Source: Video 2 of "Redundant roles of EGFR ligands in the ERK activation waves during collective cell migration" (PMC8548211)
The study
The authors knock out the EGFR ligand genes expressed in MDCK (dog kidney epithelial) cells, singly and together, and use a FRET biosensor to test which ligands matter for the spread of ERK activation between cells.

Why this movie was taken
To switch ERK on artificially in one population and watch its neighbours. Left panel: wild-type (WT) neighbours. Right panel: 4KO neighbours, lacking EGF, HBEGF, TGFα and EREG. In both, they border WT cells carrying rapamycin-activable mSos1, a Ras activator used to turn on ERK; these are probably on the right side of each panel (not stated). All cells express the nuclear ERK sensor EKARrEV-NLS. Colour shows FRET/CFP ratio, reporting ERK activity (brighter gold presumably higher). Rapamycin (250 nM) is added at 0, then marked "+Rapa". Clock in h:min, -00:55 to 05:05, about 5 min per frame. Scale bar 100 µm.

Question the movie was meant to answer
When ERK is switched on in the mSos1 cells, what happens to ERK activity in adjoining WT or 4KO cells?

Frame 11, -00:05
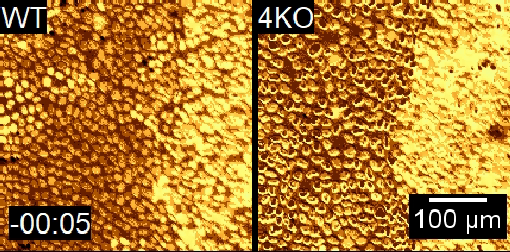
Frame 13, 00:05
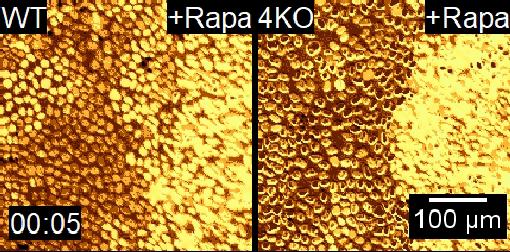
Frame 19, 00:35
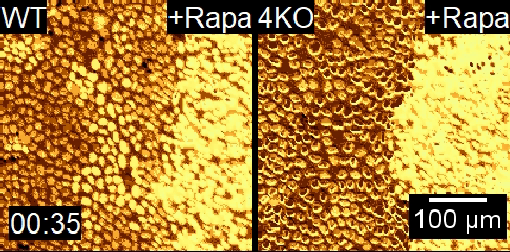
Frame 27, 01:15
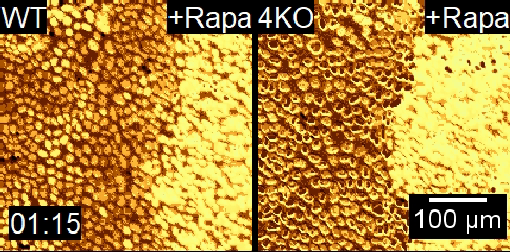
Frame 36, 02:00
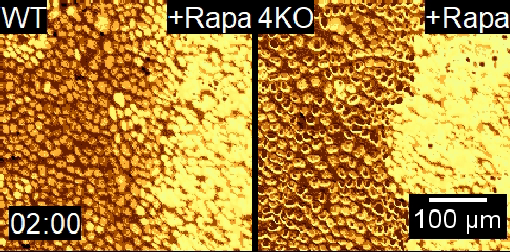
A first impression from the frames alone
Some isolated 'active' 4KO cells look like smooth, enlarged discs, possibly dividing cells rather than ERK responders. Most 4KO nuclei show a dark centre with a bright rim. A few instead become uniform, larger, rimless patches for tens of minutes and then vanish: upper sheet around -00:15 to -00:05, a border cell around 00:55, a large patch just inside the border about 02:30-03:00 that is gone by 03:10, and a patch at the lower-middle border around 04:35-04:50. An NLS sensor floods the cytoplasm when the nuclear envelope breaks down, and some EKAR-family sensors also respond to mitotic CDK1. Inference: part of the sporadic 4KO activity, and part of the ambiguous 'direct reception' at the border, could be mitosis or rounding cells. The notes did not consider this.

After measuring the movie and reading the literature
Smooth discs in 4KO sheet: probably dividing cells
Nine smooth discs that flash up for 15-30 minutes among cells lacking four growth-factor genes look like cells in division, though no DNA or raw channel was available to prove it, and they are too few to change the paper's result.

The decisive tests for mitosis (raw channels, a DNA view, inhibitors) cannot be run on this movie, so what follows rests on shape and timing.

In the 4KO sheet most nuclei are drawn with a dark centre and bright rim. Nine cells instead become smooth orange discs; I kept these from 15 tracks that passed a flat-patch rule. All four cases the first reader named are among them. In 8 of 9 the start is visible and takes one 5-minute frame. In six profiled cells display brightness jumps to about 0.7 while internal texture nearly disappears, for 15-30 minutes.

The sequence resembles cell division. A compact nucleus gives way to a larger uniform patch, and in 4 of 9 two smaller patches clearly follow. A two-lobe score, designed after looking, agreed in 7 of 8 scorable events, one only weakly, against 10% of random nuclei; G failed and H could not be scored. In Video 4, 3 of 8 candidates viewed look like dividing 4KO cells, one of them tracked cleanly through onset. The paper's Fig 1D shows one such cell with this sensor. Videos 1 and 3 were not scored.

Several results limit the first reader's reading. Only 2 of 29 listed sudden brightenings in 4KO are these discs; the rest are mostly compact bright nuclei that mitosis does not explain. Response to CDK1 is not shown: the sensor was made to avoid it, and of three V4 cells measured one rose from 0.56 to 0.68, one stayed flat below its neighbours, and one fell with its start not captured. Fig 1D does shift from cyan to green by eye. Also, V4 discs fade to or below their neighbours, while V2 discs hold a level above dark nuclei. The one-sided rims in V2 suggest that its interphase display is distorted by misregistration, background or saturation, but which is untested.

For the experiment the discs matter little. Three lie about 20-35 um from the border and could be mistaken for signal reception, but discs fill 1.5% of the border strip, and removing them changes its mean from 0.470 to 0.467. Six lie far away and two began before rapamycin.

The source figure for this experiment, Fig 3D-F, was viewed and does not mark them. Mitosis as a hazard is named in the paper for the older sensor and is known for another ERK reporter. I put mitosis at about 85% for the seven events with some sign of two daughters: a useful caution, known in kind, without effect on the paper's conclusion.

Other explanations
1. Isolated interphase ERK pulse, about 5%: for, most other sudden 4KO brightenings are compact nuclei that fit this and not mitosis (27 of 29 printed); against, discs differ by enlarged uniform form, similar level and two patches after.
2. Ligand reception by border cells, about 3% for the discs: six of nine are about 90-260 um away and two (A, I) began before rapamycin. Reception in other border cells is not excluded.
3. Apoptosis or extrusion, about 5%: rounding fits and G shows no clear daughters; against, two patches in most others.
4. Display, focus or misregistration artefact, about 2% as the whole cause: single cells, different onset frames, neighbours unchanged; it may well set their colour level.

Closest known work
Nearest: PMC8548211 (source, opened), Fig 1D: mitotic MDCK cell with the same sensor, enlarged and then two cells. What is left as new is only that such cells can be picked out in Video 2, three near the border.
PMC7615346 (opened): Erk-KTR responds off-target to Cdk1, a modified sensor, and envelope breakdown prevents KTR readout in mitosis; differs in reporter type and in zebrafish/fly embryos.
PMC6387119 (opened): no match for mitosis or CDK1. PMC7383902 (opened): a Cdk1 FRET sensor as M-phase marker only.
PMC3926607, PMC12616953: search hits, not opened. Ponsioen et al 2021: cited in the source, not found or read.

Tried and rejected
Wide-band flat-patch detection: many compact nuclei and WT pulse cells. One-frame jump count without shape: 70 in 4KO, 226 in WT at threshold 0.2, so not specific. WT zero rejected as a control. V3 size search gave 4 detections and no tracks, with nuclei merging; a failed measurement, not evidence of absence. V4 area search returned 44 and 43 candidates, mostly not mitoses among the 8 viewed: 5 of 8 were touching or large nuclei. A stricter V4 search returned no output. V4 tracks: 171,141 merged from about f85, 664,214 only f56-62 usable.

